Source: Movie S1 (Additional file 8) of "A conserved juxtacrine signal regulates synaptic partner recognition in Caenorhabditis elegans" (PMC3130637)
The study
The authors ask how neurons pick their correct synaptic partners, using the PHB sensory neurons and AVA interneurons in the worm's tail region. They combine a fluorescent marker of PHB-AVA synapses with a behavioural assay of PHB circuit function.

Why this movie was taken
It shows the behavioural assay in a wild-type animal. An adult on a dry, unseeded agar plate is touched on the nose with a hair pick, the stimulus used to start backward movement. A drop of 0.1% SDS detergent (noxious) in M13 buffer is then placed with a mouth pipette on the agar near the tail, where the agar absorbs it (a 'dry drop'). The caption says the drop is outlined in red. Single greyscale view, no fluorescence; the worm is the dark sinuous body. The objects at the frame edges are not labelled. Frame interval and scale are not given. Whether this animal carries the synapse marker is not stated.

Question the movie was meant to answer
How does a wild-type animal move after the nose touch and when it meets the SDS drop?

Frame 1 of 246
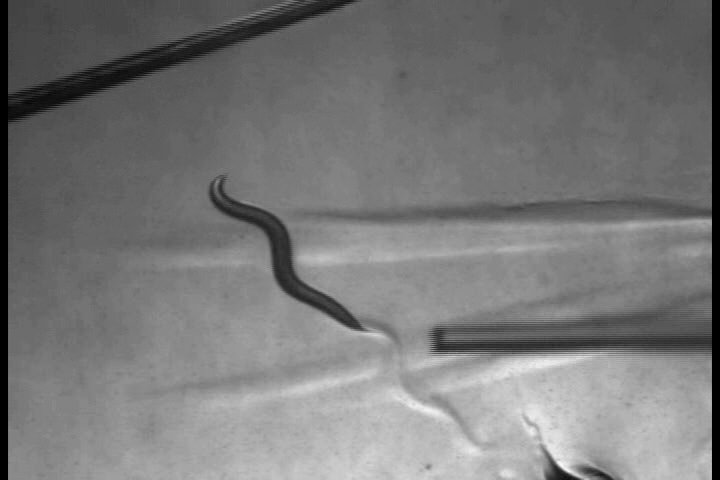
The adult worm is crawling, or has just paused, with its body in the alternating dorsal and ventral bends of normal locomotion, which muscle on one side makes by contracting while the opposite side relaxes. A matching wavy groove in the agar runs back from its sharply tapered tail, so it probably arrived by forward crawling, with the blunter, curled end as the head.

From other work, nose touch excites sensory neurons, chiefly ASH, which recruit command interneurons including AVA. AVA drives A-type motor neurons, sending the body wave from tail to head so that the worm backs up. PHB neurons expose their sensory cilia through the phasmid openings in the tail, detect repellents such as SDS and synapse onto AVA. Their activity is known to oppose backing, which would keep a retreating worm from entering noxious chemicals tail first.

The assay sets these inputs against each other: touch starts the retreat, and SDS near the tail tests whether PHB can cut it short. How long backing persists is therefore a readout of PHB circuit function, though not of the synapse alone.

No contact or outlined drop is visible yet. The shaft ahead of the head is probably the hair pick, and the blunt tube near the tail the pipette.

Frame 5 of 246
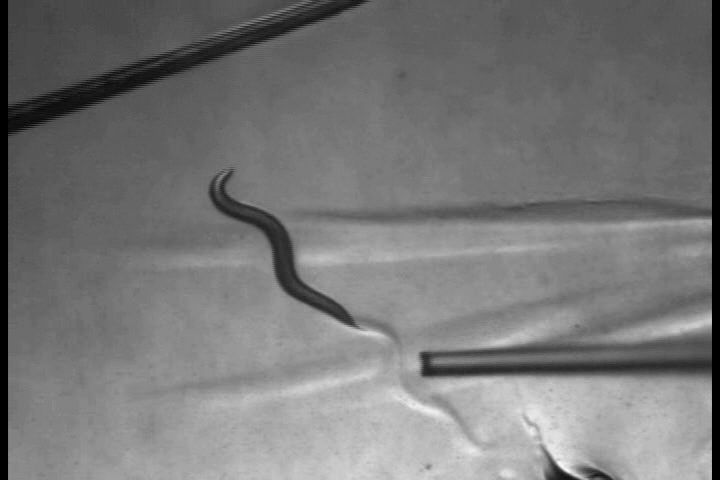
The worm is crawling slowly forward, so it had not paused: its head tip advances along the curve it is already making, and its tapered tail slides up the groove by a few percent of body length. Each part of the body follows nearly the same path as the part before it. In crawling *C. elegans*, this happens because bends start at the head and pass tailward while the agar groove resists sideways slip. This supports the earlier head and tail assignment.

From other work, forward crawling depends on B-type motor neurons, promoted by the AVB and PVC interneurons and coupled along the body by stretch sensing, while AVA-driven backing is suppressed. The worm is probably in that state now.

The pipette shifts toward the old track behind the worm without coming nearer to the tail, and the pick shifts slightly toward the head, but neither touches the worm and no drop is visible. This is therefore baseline locomotion, with no sign yet of a response through ASH or PHB.

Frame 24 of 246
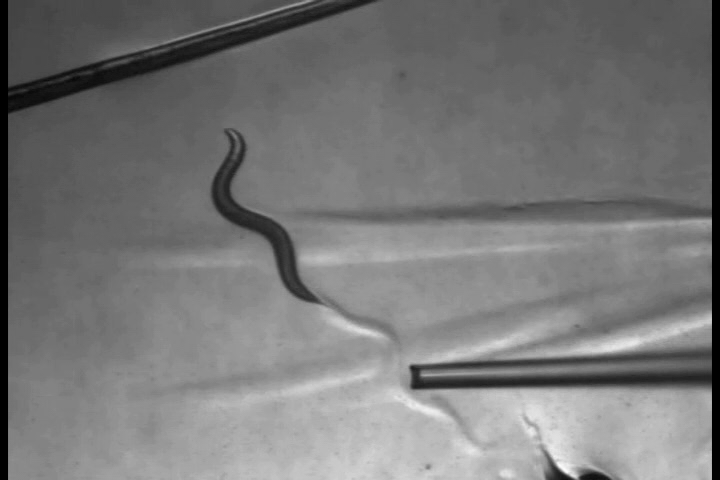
The worm keeps crawling forward by about a fifth of its body length and starts its next body bend at the head. The head tip, first curled to one side, straightens and then curves the opposite way, so the active side of its neck muscle has probably switched between dorsal and ventral (this view does not show which is which). From other work, head motor neurons such as SMD and RMD help produce these alternations.

The older bends stay almost fixed on the agar while the body slides through them and the tail leaves fresh groove behind. Relative to the worm, those bends therefore travel tailward and convert muscle contraction into thrust with little slip.

The smooth advance, without a pause or reversal, fits a maintained forward state. The pick has not touched the nose, and the pipette lies near the old track with no visible drop, as the tail draws away from it. Neither nose-touch nor PHB input is being tested yet.

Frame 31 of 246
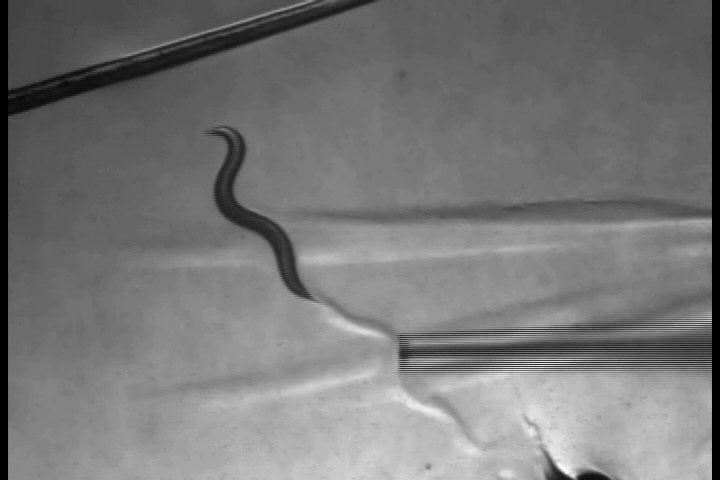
The worm is still in its forward state, but it advances more slowly and mainly deepens the new bend at its head. The tail slides only a few percent of body length up the groove, less per frame than in the previous interval. The head tip moves more than the tail, curling further to the side it had just turned toward, mostly in the last few frames.

Muscle on the inner side of that bend is probably shortening while the opposite side relaxes. From other work, the head can bend partly independently of the trunk, so this could be the next crawling bend, exploratory head movement, or both. The trunk bends hardly change and no wave runs from tail to head, so this is a slowing and not a reversal.

The pipette shifts toward the tail but remains behind it, with no visible drop, and the pick stays clear of the nose. The slowing therefore cannot be assigned to touch or SDS, and looks like spontaneous variation in crawling.

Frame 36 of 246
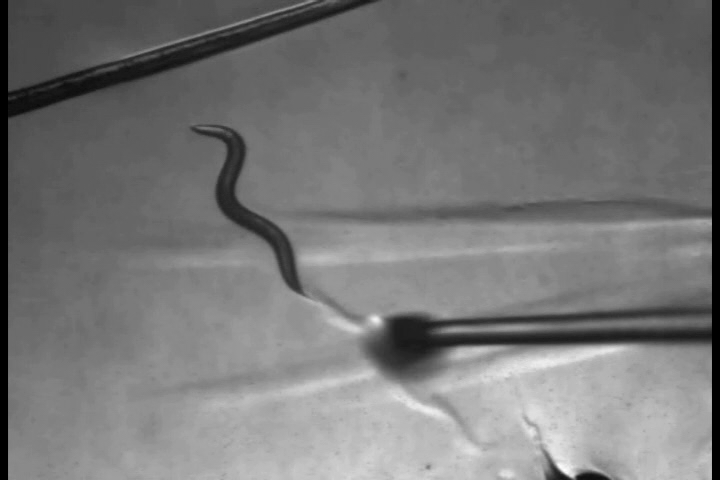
The worm stays in its forward state and resumes a somewhat steadier advance: head tip and tail each move several percent of body length along the path, while the trunk bends stay nearly fixed on the agar. The head reaches outward and its hooked tip opens, so muscle tension on the inner side of that bend is probably easing. This makes the earlier curl look more like a passing head movement or part of the next crawling bend than the start of a turn.

In the last two frames a drop, presumably the SDS, spreads from the pipette tip onto the old track, about a third of a body length behind the tail. SDS is not volatile, so the phasmid cilia of PHB should not sense it until the tail reaches the treated agar. The unchanged crawling fits this, although a response could also be too slow to show yet. The pick has still not touched the nose, so here the drop precedes the touch, laying a chemical barrier across the likely retreat path.

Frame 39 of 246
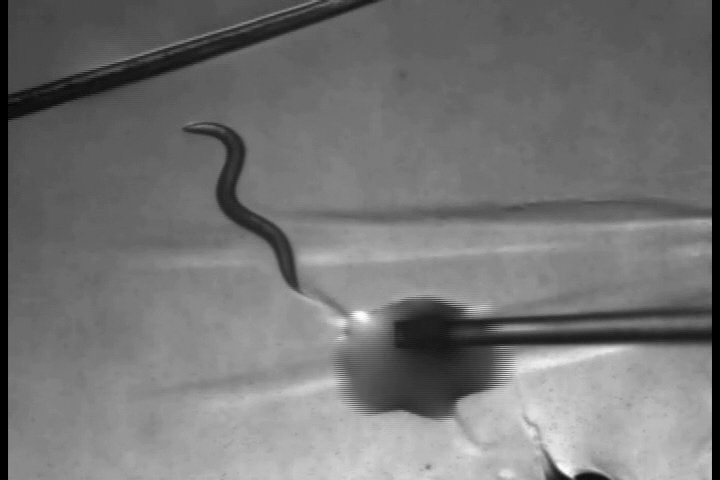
The worm stays in its forward state while the drop, presumably SDS, spreads rapidly behind it. Head tip and tail each advance only a few percent of body length and the trunk bends stay in place, so the animal neither startles, speeds up nor reverses.

The liquid spreads mostly in the first frame or two, then slows. It covers more of the old groove, and its near edge now lies about a fifth to a quarter of a body length from the tail, closer than before even though the worm moved away. The phasmid openings still lie outside the wet area, so PHB probably has no direct SDS input yet.

The drop is still liquid, not absorbed. In similar drop assays, liquid touching a worm can wick along its body to the head and excite amphid neurons such as ASH. Letting the agar soak up the drop should confine the stimulus to the tail. The pick has not touched the nose.

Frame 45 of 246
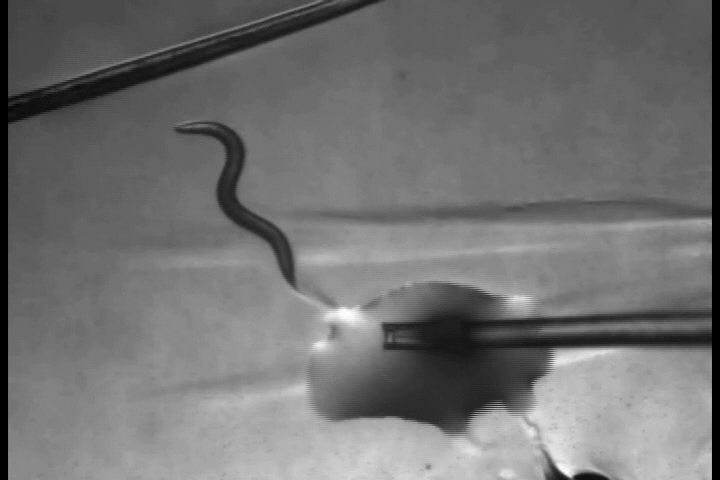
The worm keeps its slow forward run, with no sign that its nervous system has registered the drop. Head tip and tail each advance only a few percent of body length. The head follows its new bend outward, while the trunk bends stay almost fixed on the agar. With no tail-to-head wave, the AVA-driven backing program is probably still off.

The drop, presumably SDS, keeps growing, but more slowly than at first, as the pipette pushes further in, and it widens across the old groove. Its edge follows the retreating tail, leaving a gap of roughly a fifth of a body length or slightly less. The animal's slow advance therefore has not outrun the spreading liquid. The thin, transparent tail tip is hard to tell from the groove, so the true gap may be smaller. Without visible contact, the unchanged crawling still says nothing about PHB sensitivity. The pick remains clear of the nose.

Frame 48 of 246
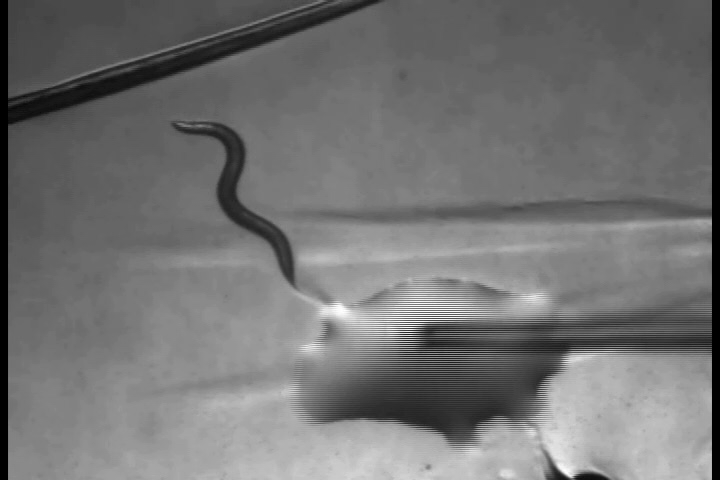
The worm stays in the forward state and barely advances: its head tip creeps outward by about a percent or two of body length, while the trunk bends and the dark end of the tail stay almost in place. This is too little movement, over too few frames, to tell a brief pause from slow crawling. No wave starts at the tail, so the AVA-driven backing program probably remains off.

The drop, presumably SDS, creeps a little closer to the tail, leaving roughly a seventh of a body length beyond the tail's dark part. A thin bright line bridges that gap. It could be the transparent tail tip, the groove or liquid drawn along it, so early contact cannot be excluded. Still, the worm shows neither a forward burst nor a recoil that would suggest strong sensory activation.

The pipette begins to withdraw, so delivery is probably ending and absorption can follow. The nose remains untouched.

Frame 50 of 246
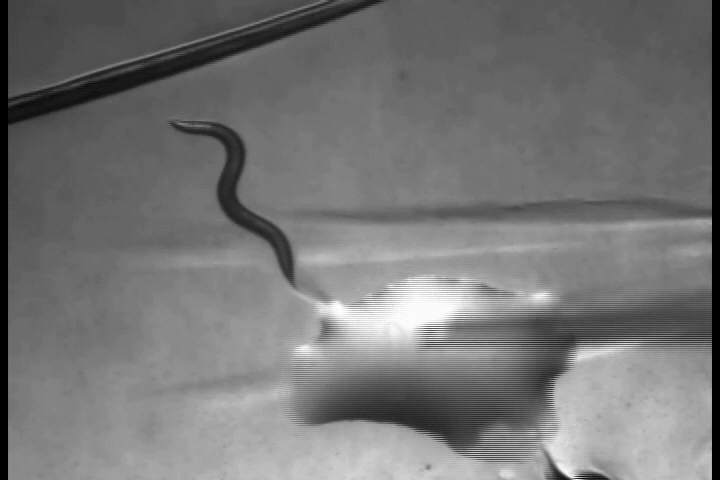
The worm stays in its quiet forward state: over these two frames its head tip extends by only about a percent of body length, while the trunk bends and the dark end of the tail hold their places. With no tail-to-head wave and no recoil, there is still no sign that AVA-driven backing or a strong response to SDS has been triggered.

The drop, presumably SDS, keeps spreading, mainly along the sides away from the worm, while its edge nearest the tail barely moves. The thin line joining tail and liquid also persists unchanged, so contact remains unresolved. The phasmid openings lie just behind the anus, not at the extreme tail tip. Even if the line is the tail tip touching liquid, PHB cilia may therefore stay unexposed unless fluid wicks forward.

The pipette blurs as it begins to leave, but the liquid has not been absorbed and the nose is untouched, so the test has not begun.

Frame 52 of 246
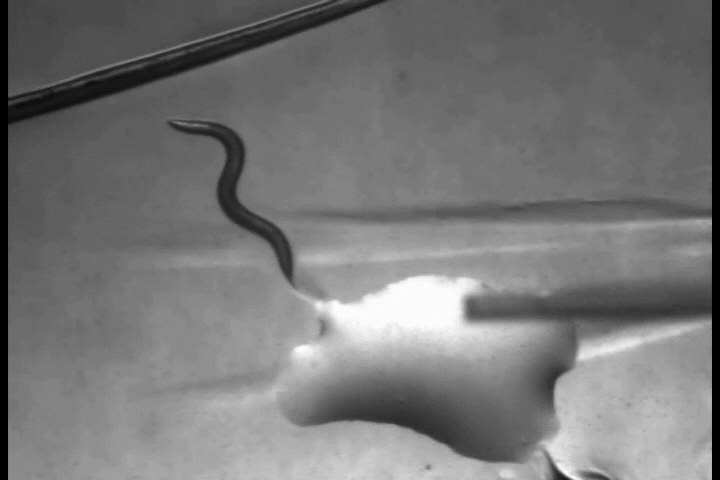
The worm stays in its quiet forward state and shows no response to the end of delivery. Its head tip and the dark end of its tail each shift forward by only about a percent of body length, barely above frame-to-frame variation, while the trunk bends hold. The pipette tip pulls back, out of focus and probably lifted off the agar. From other work, strong vibration of the agar can excite the touch receptor neurons and trigger a reversal or a burst of speed. Neither appears, so the handling has probably not disturbed the animal enough to confound the coming test, though two frames are few in which to see a response.

The drop, presumably SDS, still creeps outward at the lobe beside the old track but hardly moves at its edge nearest the tail, where the thin bright connection persists. It has not visibly soaked in, and the nose remains untouched, so PHB's influence on backing is still untested.

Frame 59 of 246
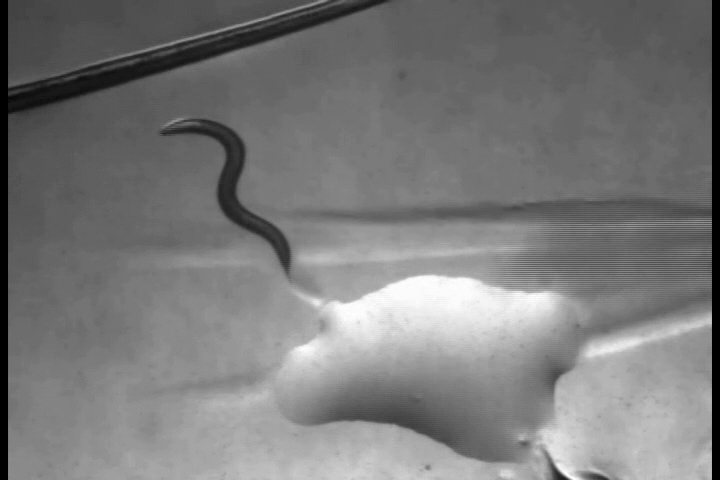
The worm picks up its forward crawl again after the near-standstill. Its head tip and the dark end of its tail each advance by roughly 4% of body length, while the trunk slides through its nearly fixed bends. The head also curves further toward the inside of its leading bend, so neck muscle on that side is probably shortening as the next body wave develops. The B-type motor neurons are probably still driving this gait, with AVA-driven backing off.

The resumption is gradual, so it looks more like ordinary variation in crawling than escape from SDS, although a weak sensory effect cannot be excluded. As the tail moves away, the thin bright line lengthens while its end at the drop stays put. At least that part is therefore probably groove or liquid in it, which makes contact with the tail less likely.

The pipette lifts clear, ending delivery. The drop's edge smooths out, but it remains liquid, and the nose is untouched, so PHB's effect on backing is still untested.

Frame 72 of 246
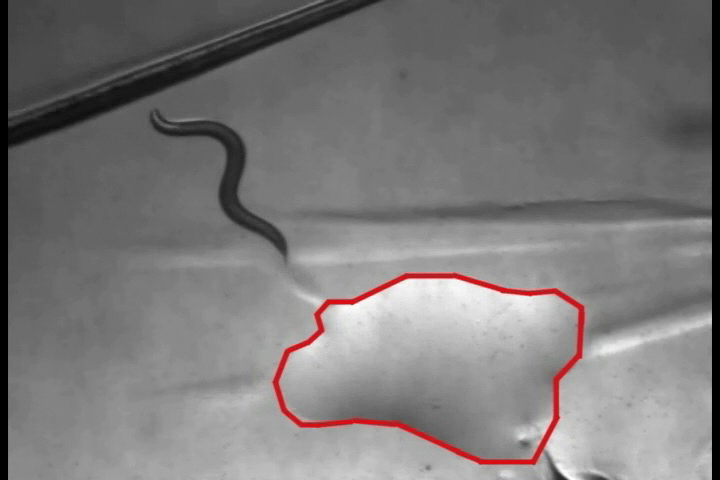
The worm keeps its forward state and starts the next half-cycle of its body wave. Its head tip, which had been curling one way, reverses and hooks toward the pick, so activity in the neck muscles has probably switched sides. The tail slides up its groove by roughly 7% of body length while the trunk bends stay nearly fixed on the agar, so thrust still comes from a wave travelling tailward. The pick is now being swung toward the nose, by nearly a tenth of a body length, but a small gap remains. Bending toward it probably reflects ordinary alternation, because ASH senses nose touch by contact.

The drop, presumably SDS, loses its domed, sharply edged look as the agar takes it up. The outline now added should mark the treated area, which will be hard to see once dry. The strip between tail and drop lengthens and dims, supporting groove over tail contact.

The phasmid openings still lie outside the outline, so PHB probably has no SDS input. Both stimuli are now nearly in place, but backing has not begun.

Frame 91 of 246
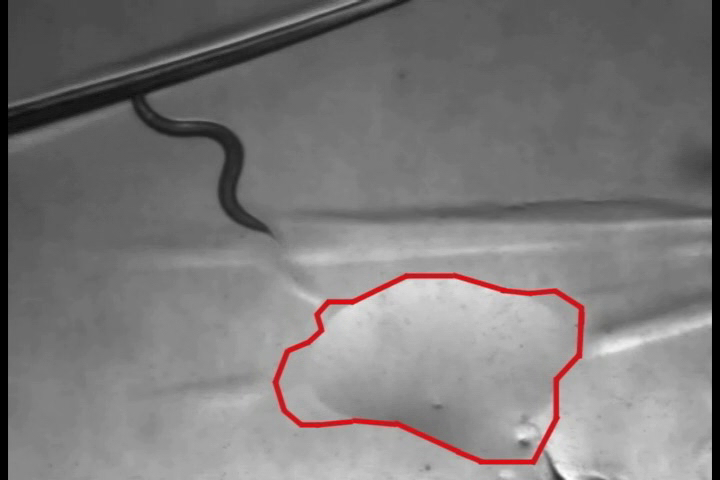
The pick is swung onto the worm's nose and stays over it, so the touch is probably delivered here, but the worm crawls on in its forward state and no retreat has begun. The shaft moves in by a further few percent of body length and reaches the head tip at about frame 75. It then draws slowly away while the neck hook opens and the head keeps reaching after its edge, so nose and shaft overlap for about 15 frames. The tail advances by roughly a tenth of a body length through nearly fixed trunk bends, with no slowing.

Overlap in this view does not prove contact, because the shaft could sit slightly above the agar. If the nose is touched, ASH, helped by FLP and OLQ in other work, may be only weakly excited, or AVA may not yet have overcome the forward drive. At ordinary crawling speed this interval would be under a second, so a delayed reversal remains plausible.

The drop's visible wet edge draws inside the outline as the agar absorbs it. The tail is now farther away, so PHB remains probably unstimulated, and a longer retreat would be needed to bring the phasmids onto SDS.

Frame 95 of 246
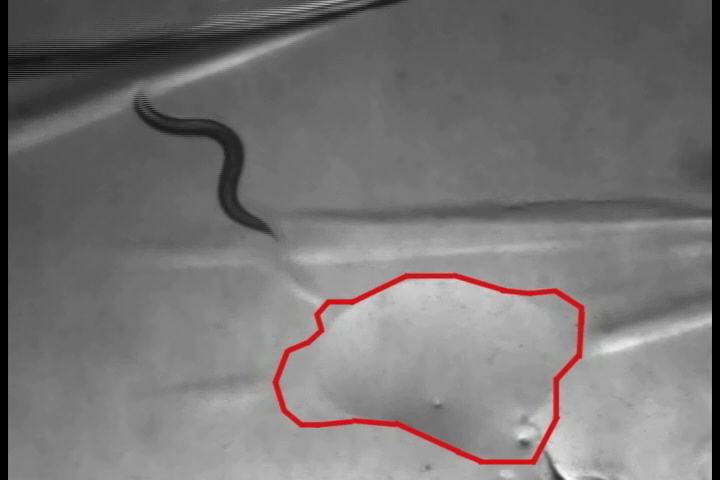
The worm now appears to be starting its retreat. As the pick lifts quickly away, the uncovered nose lies where the shaft had been, which supports contact but does not prove it. For the first two frames the tail still creeps forward, by about 1% of body length. Then the head tip draws back, and by the last frame the tail has pushed back down its old groove by about 2% of body length. Both ends move tailward while the trunk bends stay nearly in place, so the whole body seems to be sliding backward along its path. The departing pick would drag the head the other way, making passive pulling unlikely.

ASH, with other nose-touch neurons, has probably recruited AVA and related interneurons, shifting drive from B-type to A-type motor neurons. Backing starts nearly 20 frames after the pick first reached the nose and just as it leaves. That fits a slightly delayed touch response, though the pick's sudden removal or a spontaneous reversal could also explain it. The tail is still outside the outlined SDS area, so PHB has probably not yet acted on this backing.

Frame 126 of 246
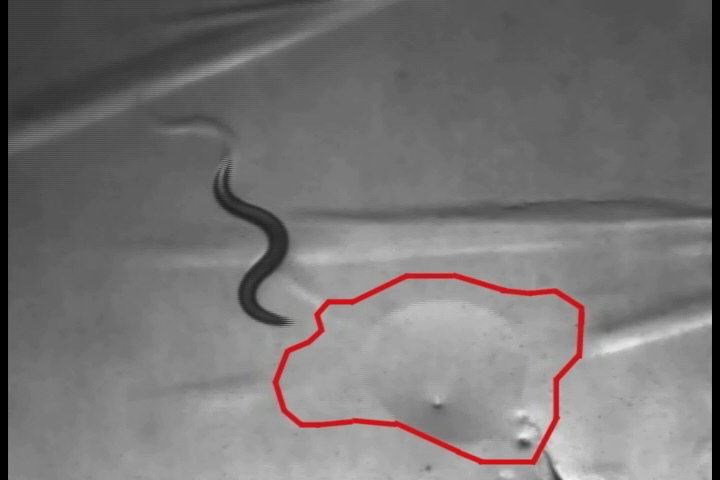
The worm is now clearly backing, so the retreat suggested in the last note is real. It withdraws by about half a body length, and the head follows the bends vacated by the trunk, leaving a fresh groove. The tail departs from its old forward track, swings to one side and then curves back toward the drop. This means it is generating new bends that pass headward rather than simply being pulled along the groove. From other work, AVA and related interneurons drive such backing through A-type motor neurons, with posterior units helping to start the wave.

Backing is faster in the first half and slower afterward, but it does not stop. The visible tail tip is now about a tenth of a body length outside the outline, so the slowing is more likely a fading touch response or normal variation than PHB inhibition, although the thin tail tip could reach farther. The drop's wet patch keeps shrinking inside the outline, and PHB is about to be tested.

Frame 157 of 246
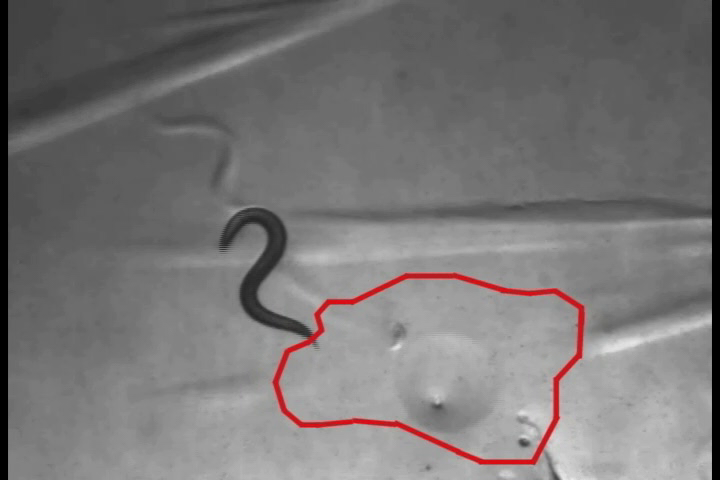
The worm ends its retreat soon after its tail enters the outlined SDS area and switches to forward movement. Backing continues as the tail meets the border and pushes in by about a tenth of a body length. The tail then draws back out nearly to the border while the trunk bends hold their places, so the body slides forward along its path. Meanwhile the head curls deeply to one side, pointing the nose back alongside the body.

SDS has probably reached the phasmid cilia and excited PHB, tipping the command circuit from AVA-driven backing to forward drive. The shallow entry leaves it uncertain exactly when the openings met SDS. The timing fits the expected wild-type response, but reversals also end spontaneously, so one trial without a buffer-only control cannot prove PHB caused it.

From other work, reversals often end in a sharp, usually ventral, head bend that reorients the animal. This curl may begin such a turn, but it is not yet a complete omega turn.

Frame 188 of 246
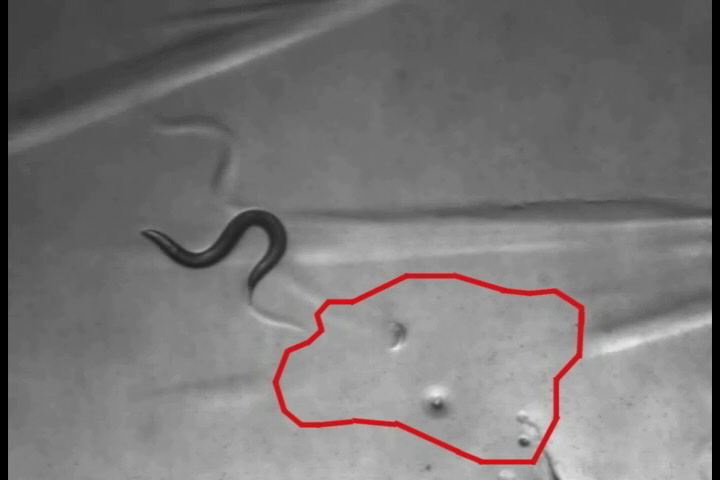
The worm has settled into sustained forward crawling, carrying its phasmids away from the SDS. Head and tail each advance by roughly a third of a body length at a fairly steady pace, while the trunk slides through nearly fixed bends and the tail leaves a fresh groove ending at the border. The head swings out of its deep curl and then bends the opposite way, so neck muscle activity has probably switched sides and B-type motor neurons are again passing bends tailward. The curl was therefore the deep first bend of the new run, not an omega turn. It still shifts the heading, since the head leaves the old track instead of returning toward the pick.

Forward drive outlasts tail contact with the treated area, which fits a stable switch: in other work, forward and backing circuits inhibit each other. PHB probably helped trigger it, though spontaneous termination remains possible. The visible wet patch, nearly gone now, was far from the tail, making wicking to the head unlikely.

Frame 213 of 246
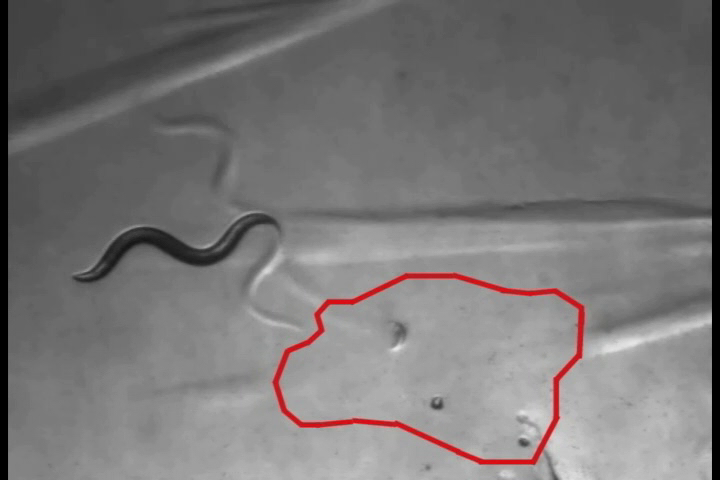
The worm keeps up its forward run and settles into regular crawling, with no second reversal or pause. Head and tail each advance by another third of a body length, at a steady and perhaps slightly quicker pace than before. The head completes a bend to one side and its tip begins to hook back the other way, so its neck muscles are probably alternating normally again. The new bends are shallower than the deep one the tail is now leaving, which supports reading that bend as a single reorienting bend at the switch rather than a lasting change in gait.

The tail is now about two-thirds of a body length of groove from the outline, so PHB input has probably ended. Forward drive no longer needs it: B-type motor neurons, with AVB and PVC support, can probably sustain crawling while AVA stays quiet. The last visible liquid is taken up by the agar, far from the worm. Smooth crawling also argues against lasting SDS damage to movement.

